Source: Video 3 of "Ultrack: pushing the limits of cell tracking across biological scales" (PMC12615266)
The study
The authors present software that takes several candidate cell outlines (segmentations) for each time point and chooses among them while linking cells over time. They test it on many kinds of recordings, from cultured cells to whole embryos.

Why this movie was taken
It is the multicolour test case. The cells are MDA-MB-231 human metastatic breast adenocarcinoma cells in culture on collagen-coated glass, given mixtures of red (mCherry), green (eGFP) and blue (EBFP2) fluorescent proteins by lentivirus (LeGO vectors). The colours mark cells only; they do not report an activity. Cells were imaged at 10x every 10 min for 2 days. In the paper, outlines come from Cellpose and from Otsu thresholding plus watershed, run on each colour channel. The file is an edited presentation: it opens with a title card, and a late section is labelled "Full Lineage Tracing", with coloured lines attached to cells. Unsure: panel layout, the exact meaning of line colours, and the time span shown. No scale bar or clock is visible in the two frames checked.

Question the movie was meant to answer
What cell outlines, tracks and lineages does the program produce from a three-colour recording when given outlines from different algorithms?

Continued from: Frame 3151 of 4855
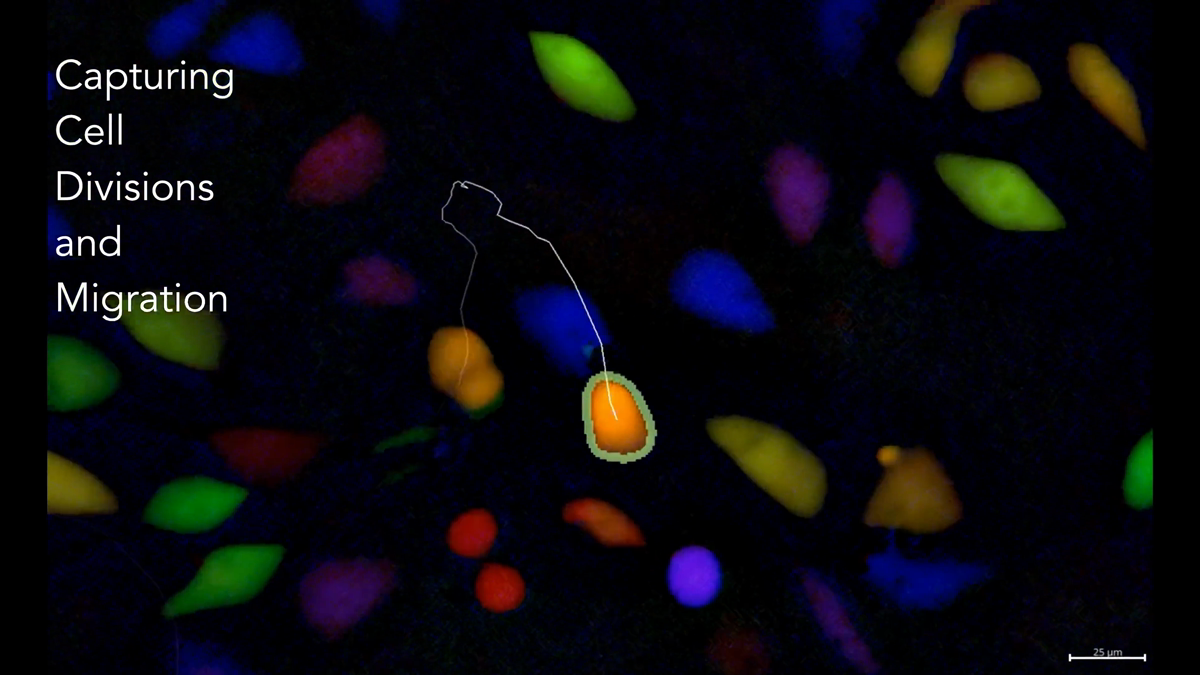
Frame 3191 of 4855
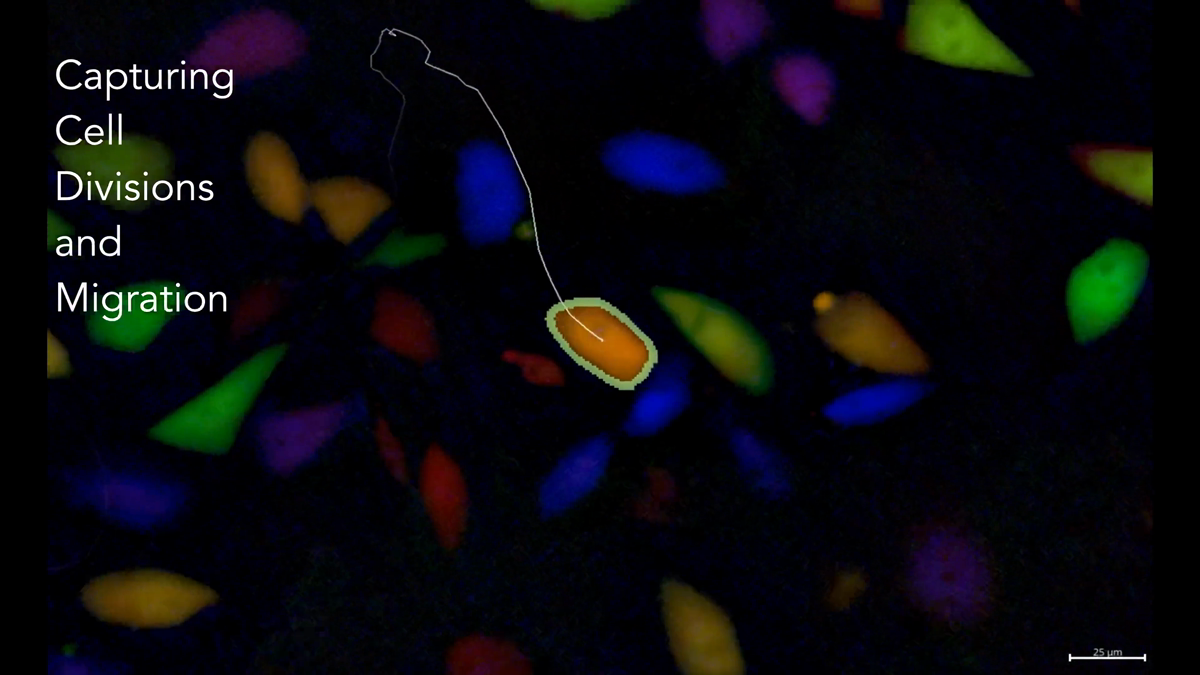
The tracked mCherry/eGFP daughter respreads and keeps migrating instead of dividing, so the bright oval I thought might be starting to round was more likely a rear retraction. It briefly becomes more compact, then dims and lengthens along a new axis. It covers only about 30 µm while curving toward a newly divided EBFP2-rich cell, suggesting gradual front reorientation. A small eGFP-containing speck sits behind it beside its path. A similar speck already lay near the cell before it crossed the EBFP2 neighbour, so this is probably mobile debris or a fragment of another cell rather than cytoplasm newly torn from its rear.

The EBFP2/mCherry sphere divides early, confirming mitosis. Its compact daughters elongate end to end, dim and draw apart. One loses visible mCherry before the other; thinning probably drops a weak signal below the display level, since rapid protein loss is unlikely. The mCherry-rich pair also respreads and separates, while the overlapping mCherry/eGFP sisters part and then meet again at their tips.

Beside the tracked cell, a small mCherry cell that earlier showed some eGFP shrinks to a thin strip; it may be contracted, partly hidden or simply dim, and death is not shown.

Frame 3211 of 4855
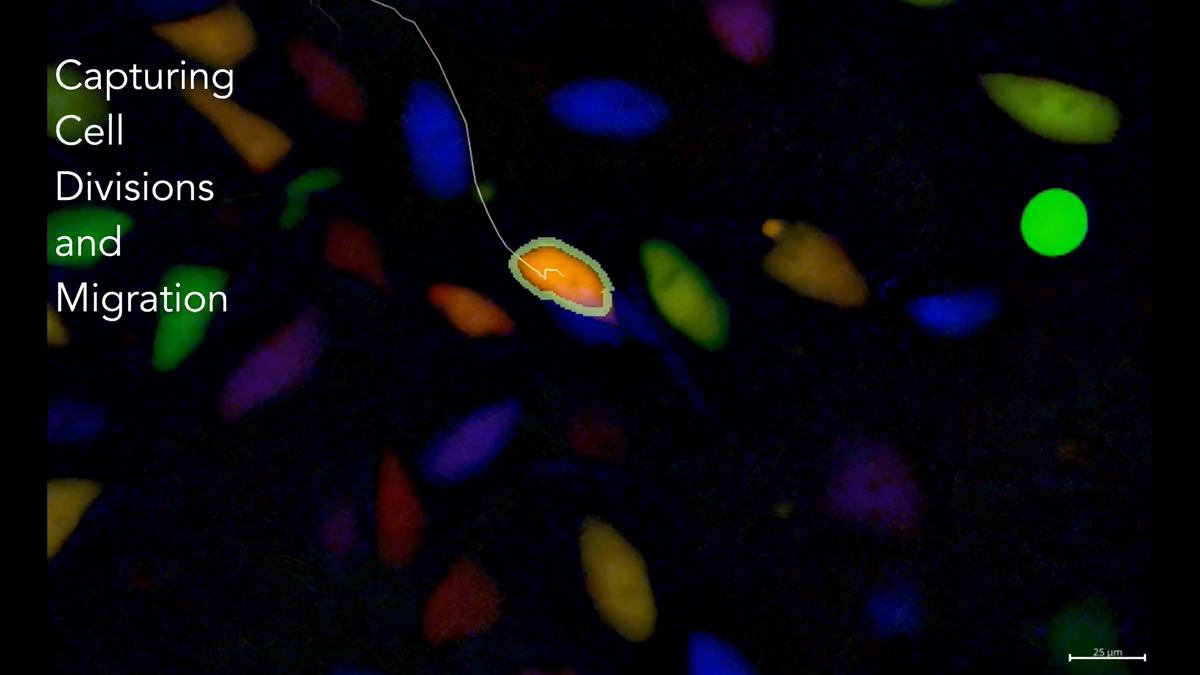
The tracked mCherry/eGFP daughter stalls again: relative to its neighbours it shifts only about 5–10 µm, its track kinks, and it shortens slightly and brightens. Its polarity has probably weakened rather than reoriented into a new run; mitotic entry is possible, but the cell is not round. An EBFP2-rich cell, probably one of the recent daughters, moves against its leading tip, and their signals overlap.

Another EBFP2 cell to the right runs about 40 µm. It first extends a long, thin process ahead, then its body advances and becomes compact, as expected when a front protrusion grips the collagen before actomyosin pulls the cell forward.

At the far right, an eGFP-rich cell rounds quickly into a very bright sphere and stays round, probably in mitosis but not yet divided. The small mCherry cell beside the tracked one enlarges into a spindle with visible eGFP, so it is alive and respreading, or is no longer partly hidden.

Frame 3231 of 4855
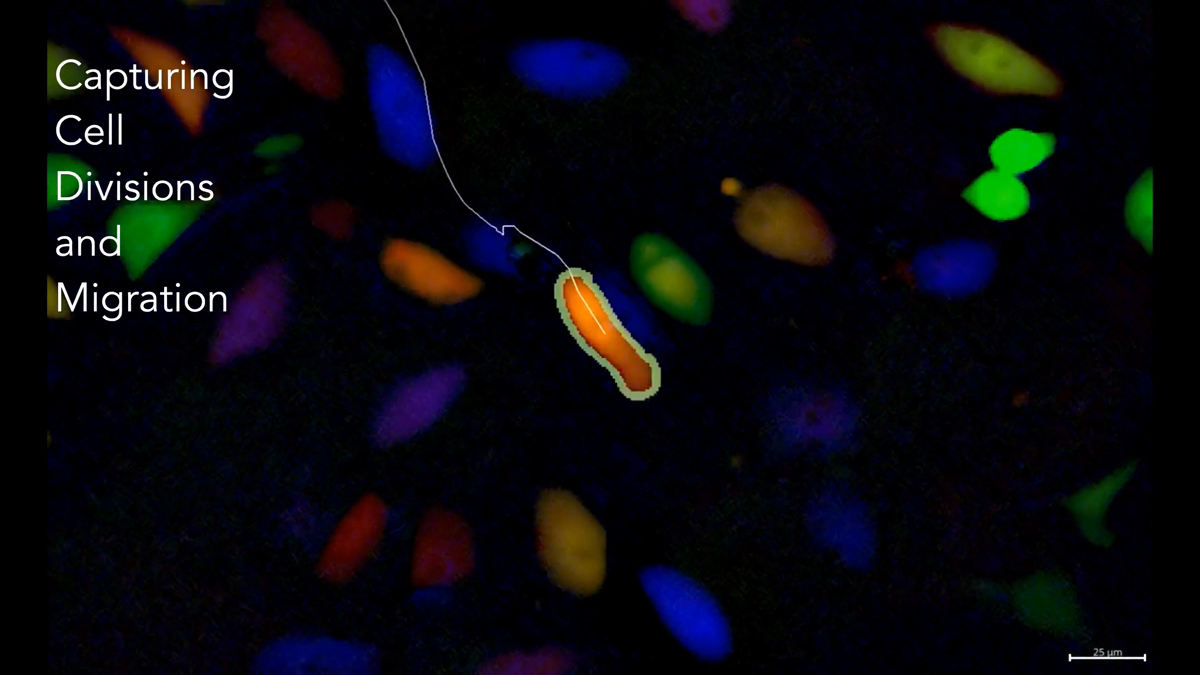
The tracked mCherry/eGFP daughter breaks out of its stall into a new directed run of about 40 µm, so the brief shortening was a pause in migration rather than mitotic entry. The cell turns its long axis and slides past the EBFP2-rich cell it overlapped, leaving that cell behind it. A small mCherry/eGFP patch first appears ahead, beyond a second EBFP2 cell. The tracked cell then stretches to that place, with a bright, thick rear and a narrower, dimmer front. The patch was probably its leading protrusion, with the connecting neck hidden or too thin to see. Adhesion to collagen at that front would let actomyosin draw the body forward.

The eGFP-rich sphere divides early, confirming mitosis. Its daughters remain touching and bright but gain pointed corners, probably the first renewed adhesions.

The eGFP-containing speck behind the cell does not stay put: it advances along the cell's path and lies about 35 µm behind it. It may be caught on an unresolved tail or be debris moving independently.

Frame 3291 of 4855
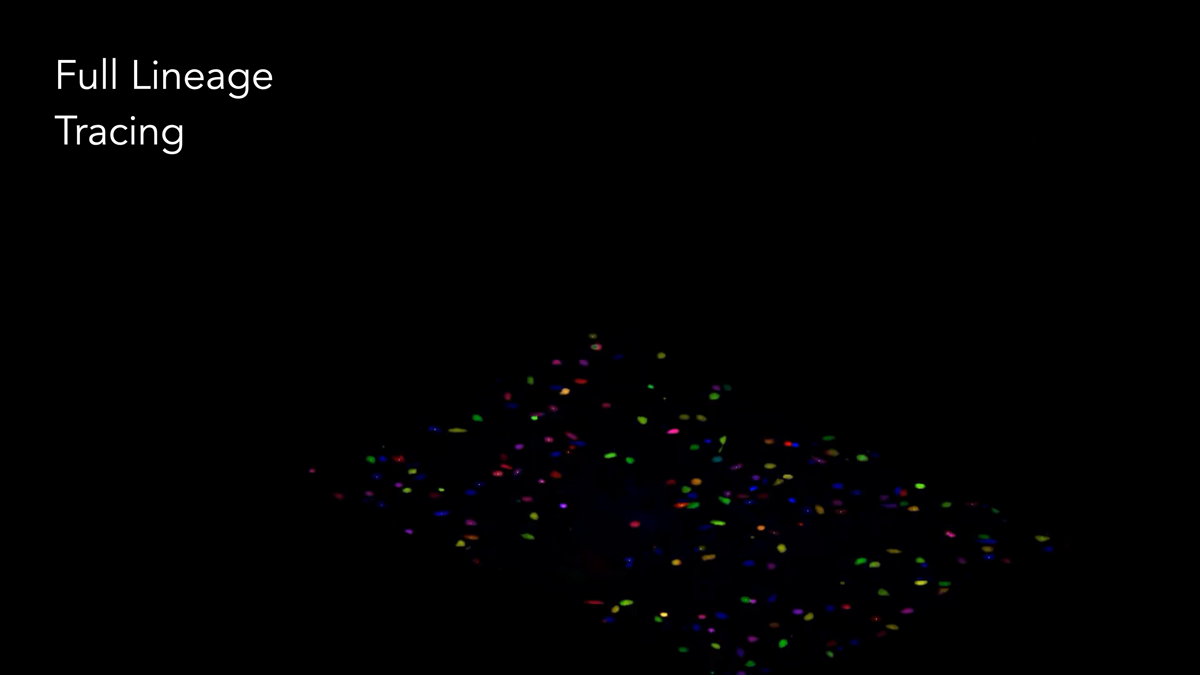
The tracked mCherry/eGFP daughter brings its cell body up to its front, completing the last step of the run. Its narrow, dim leading end fills out and brightens while its rear tapers, yet the cell as a whole advances only a few micrometres. Actomyosin contraction at the back has probably pushed cytoplasm through the neck into the adhered front. The cell ends this sequence undivided, which by the stated imaging interval is more than a day and a half after its own birth by division. The two eGFP-rich daughters stay touching and bright, and their pointed corners soften, so their first adhesions were probably tentative.

The presentation then shows the whole culture, tilted, once more at the beginning of the same recording. Well over a hundred small, separate cells carry many mixtures of mCherry, eGFP and EBFP2, and neighbours mostly differ in hue. These are the sparse founders seen at the start, before division built patches of relatives; no cells have been lost. No lineage lines rise from the cells yet, so division and dispersal cannot be compared between families.

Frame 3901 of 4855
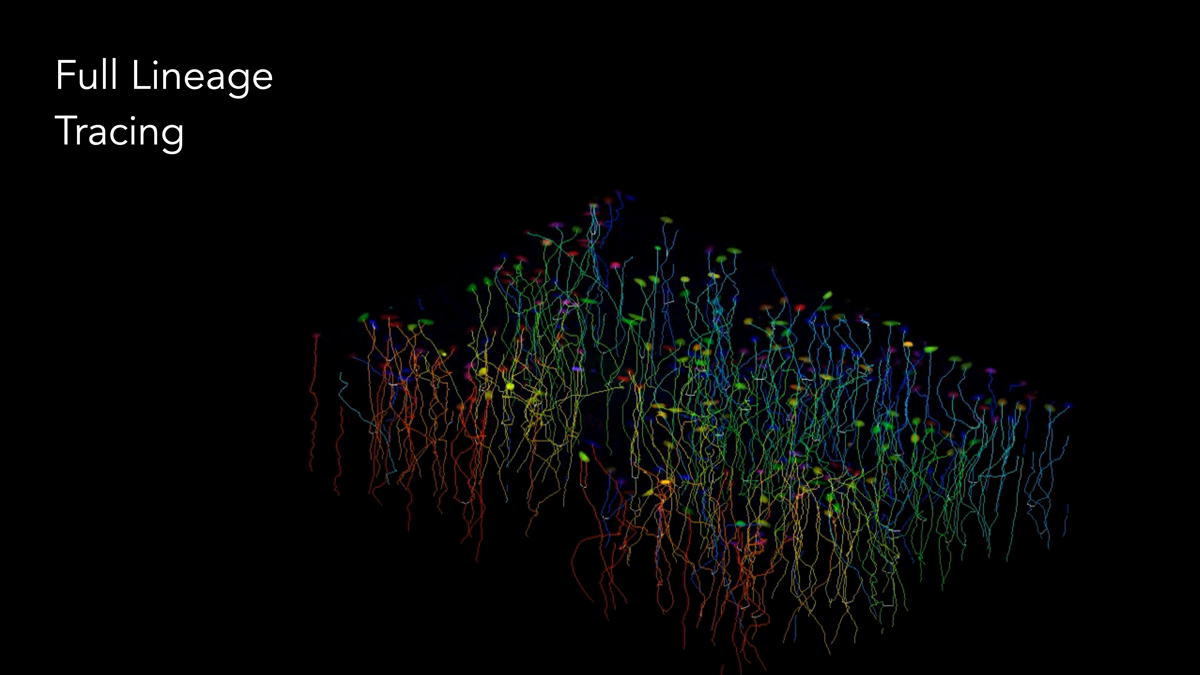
The culture now shows its history as a branching population: founders migrate, divide and leave descendants that spread into one another's territory. Each cell trails its past path below it, so height in this view is time, and a path that forks upward marks an assigned division. Forks appear early, including one beneath a pair of mCherry-rich cells, and accumulate at scattered places and heights. The divisions are therefore not synchronous across the culture, as expected of independently cycling cells.

Most paths climb with small wiggles and stay near their founder's neighbourhood, whereas a few sweep far sideways. Long directed runs like that of the tracked daughter are thus probably intermittent or uncommon, and reorientation limits net displacement. Neighbouring families still interlace, supporting the earlier view that migration mixes relatives.

Line colour shifts smoothly across the culture and often differs from the cell's own hue, so it probably encodes track identity. Some paths begin late or stop below the current cells; entry, exit, death or broken tracking could explain these.

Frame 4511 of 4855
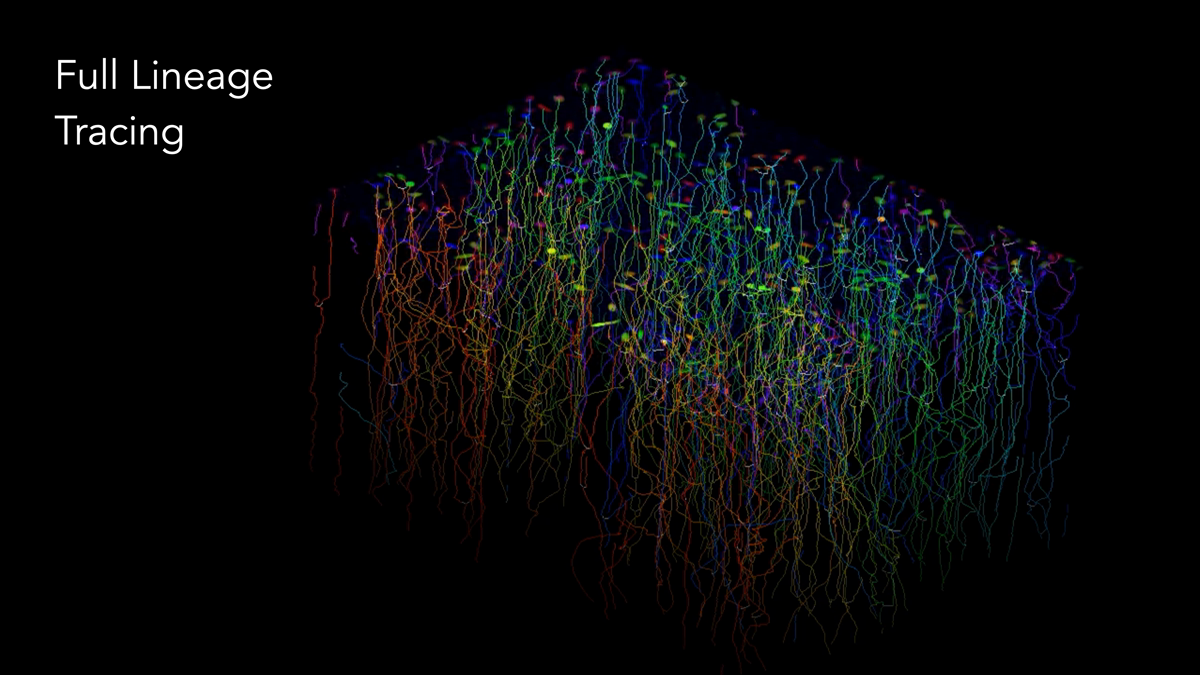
The population keeps dividing and intermixing as its history lengthens, and no family visibly takes over. The layer of cells becomes denser, and branches from neighbouring founders interlace more closely. Bright, compact eGFP-rich cells, some closely paired, still appear late, probably in or just after mitosis, so crowding has not visibly stopped the cycle. Most paths still climb with small wiggles, which fits frequent reorientation limiting net displacement.

One isolated mCherry/EBFP2 founder at the left edge shows a clear division: it brightens into a compact pair, its path forks, one daughter's branch continues, and the other ends. A dim cell of similar hue keeps appearing and fading above that end until a short, differently coloured path starts on it. The daughter therefore probably stayed alive at the rim of the field, partly out of view, and its track was broken and restarted; death followed by a newcomer is less likely.

Many similar late-starting paths appear near the right edge and within the crowd, so cell entry and broken links probably both contribute, and not every late path is a new lineage. The oldest paths fade in the display, which does not mean ancestors were lost.

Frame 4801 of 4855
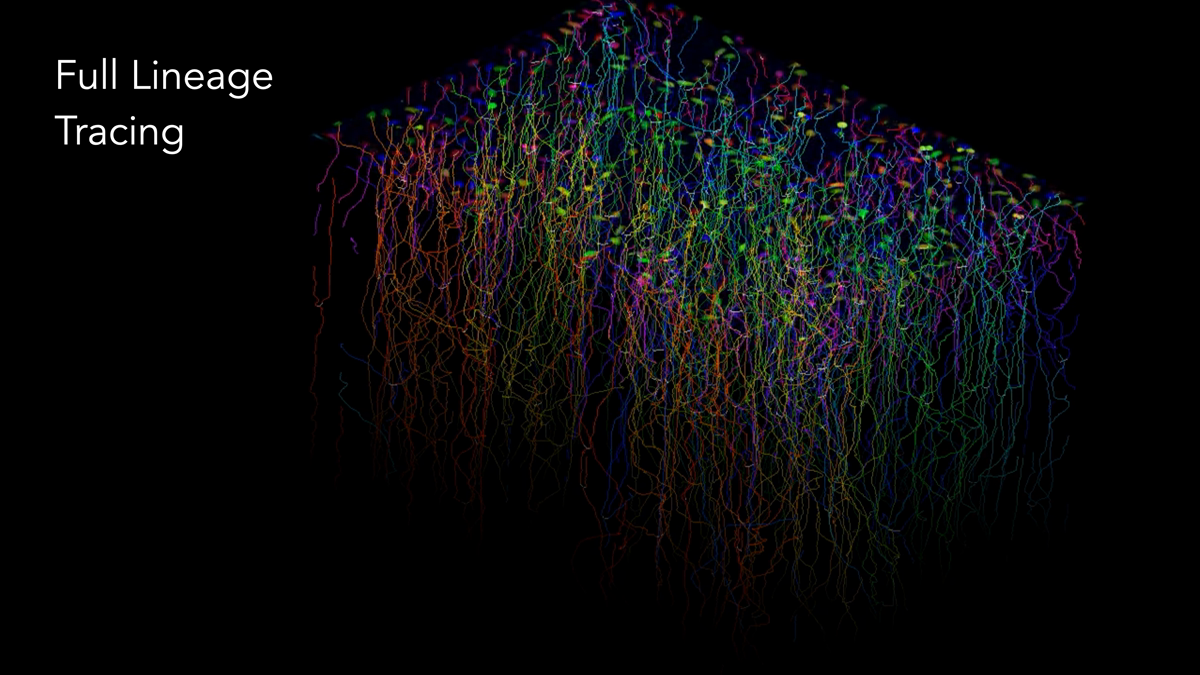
The population keeps expanding without visible saturation, and its layer now holds noticeably more cells than before. Division continues in the crowd: bright, compact eGFP- or eGFP/mCherry-rich doublets keep appearing at different places and moments, including near the far right edge late on. They are probably cells in or just after mitosis, so weak contact inhibition and asynchronous cycling still fit. Founders' descendants remain interlaced, and no family clearly dominates.

Most recent path segments still climb with short wiggles, but one near the far edge cuts almost straight sideways, indicating either a fast directed run or a mistaken link between neighbours.

More paths begin late, especially along the right edge and within the dense interior, and many share a line colour unlike the older families'. Line colour may therefore follow the order in which tracks begin as well as founder position. Edge starts fit migration into view; interior starts fit links lost when touching cells round up or overlap, so late starts would overcount families.

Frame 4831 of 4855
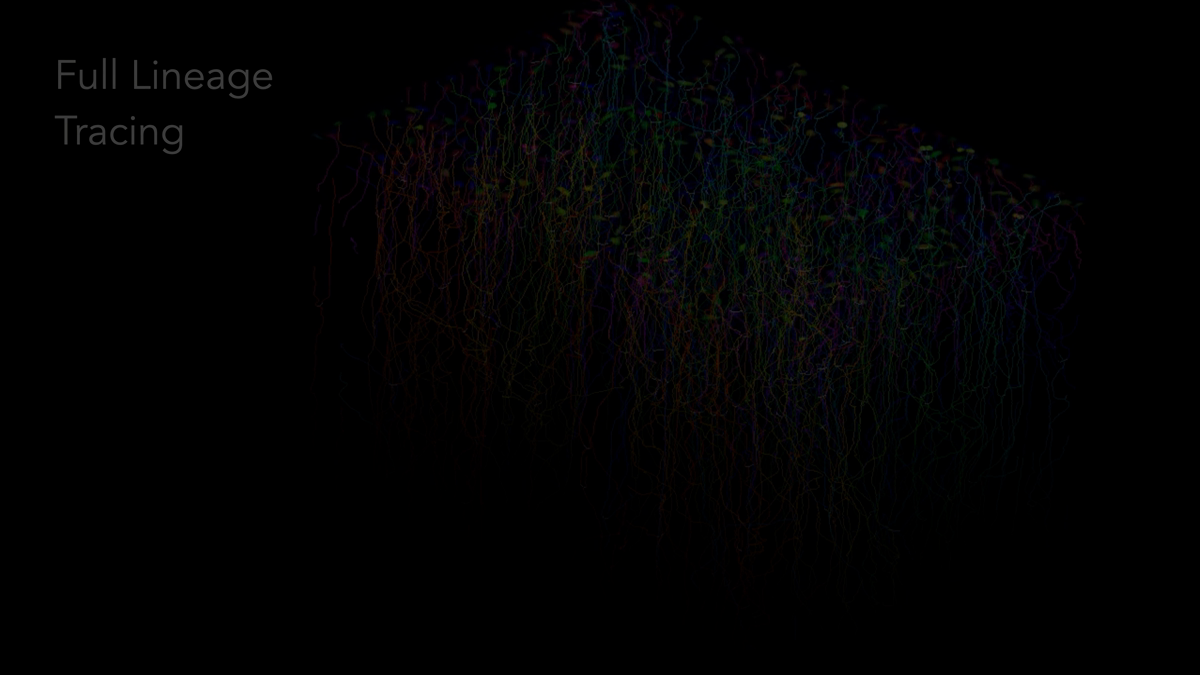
The culture shows no further biological change. Cells and their paths hold the same positions while everything, including the title, dims together, so this is the presentation fading out, not loss of fluorescent protein, cell death or detachment.

The final state is a dense but still uneven layer, with mCherry, eGFP and EBFP2 mixtures interspersed and bright eGFP/mCherry doublets still present at the far right edge. The population therefore ends the recording with no visible sign that division has stopped. Short pale links are scattered among the paths at many heights; they probably join mothers to daughters, which would again fit asynchronous division.

Together, the movie supports a population that divides on independent clocks and disperses through intermittent polarised migration, so relatives mix with strangers. Inherited hue helps check kinship, but overlap and late-starting paths leave some assigned relationships uncertain.

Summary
MDA-MB-231 cells divide on independent clocks and crawl individually, so families mix while inherited mCherry, eGFP and EBFP2 hues hint at kinship. No experimental clock is visible, and the file shows one recording three times: whole field (to about 1690), one followed lineage (to about 3250), then lineages rising through time (to 4800). Its growth must not be added up. Visible cells rise roughly 2.5-fold in the first showing, and a patch of eGFP-rich probable relatives forms by 1221, then loosens. In the second, one compact mCherry/eGFP cell rounds and brightens for roughly 2 h and divides by 2441, the same division seen in the first showing; its daughters disperse by 2871. The followed daughter alternates pauses and runs: about 80–90 µm by 3071, a stall, about 60 µm past a neighbour by 3151, then about 40 µm by 3231. It does not visibly divide again. Neighbours round, split and respread around it (3071–3231), probably as cortical actomyosin tension rises and adhesions are remodelled, then rebuilt. In the third (3291–4831), paths branch at scattered times, with no family clearly dominant.

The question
The movie answers partly. The program yields closed single-cell outlines, continuous migration tracks and mother–daughter links: frame 2441 shows one division with two outlined daughters, frame 3151 a track continuing past an overlapping EBFP2 neighbour, and frames 3901–4831 many branching lineages. One sister looks almost purely mCherry at 2441 and again shortly before 3071, but its outline moves continuously and its eGFP returns, so the program probably held the right cell through a misleading hue change. Reliability is less clear elsewhere: at 3131 overlap cuts an outline short, and at the left edge a daughter's track ends and a new one starts on what is probably the same cell (by 4511). Late-starting interior paths (4511–4801) suggest more broken links. No candidate Cellpose or Otsu outlines are identified, and no single-algorithm result or ground truth appears, so the benefit of combining them cannot be judged here.

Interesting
1. EBFP2-rich sisters respread unequally: one flattens while the other stays round at 3111, then follows by 3131. They may inherit unequal adhesion machinery, or meet different space, since an mCherry cell lay beneath them. The delay is clear; the cause is a guess. Test: image paxillin and traction across many isolated sister pairs.

2. The tracked daughter passes an EBFP2 neighbour without reversing (3151) and slides past another by 3231, suggesting weak contact inhibition of locomotion. Confidence is moderate: few encounters, and height is unresolved. Test: score collisions in confocal stacks, with E-cadherin restored or Eph signalling altered.

3. eGFP vanishes in patches from mixed cells beside bright eGFP-containing neighbours, then returns (2441, and 2871–3071). Local background correction is more likely than protein loss, but the movie cannot prove it. It matters because hue is the check on kinship. Test: compare the uncorrected eGFP images of the same cells.

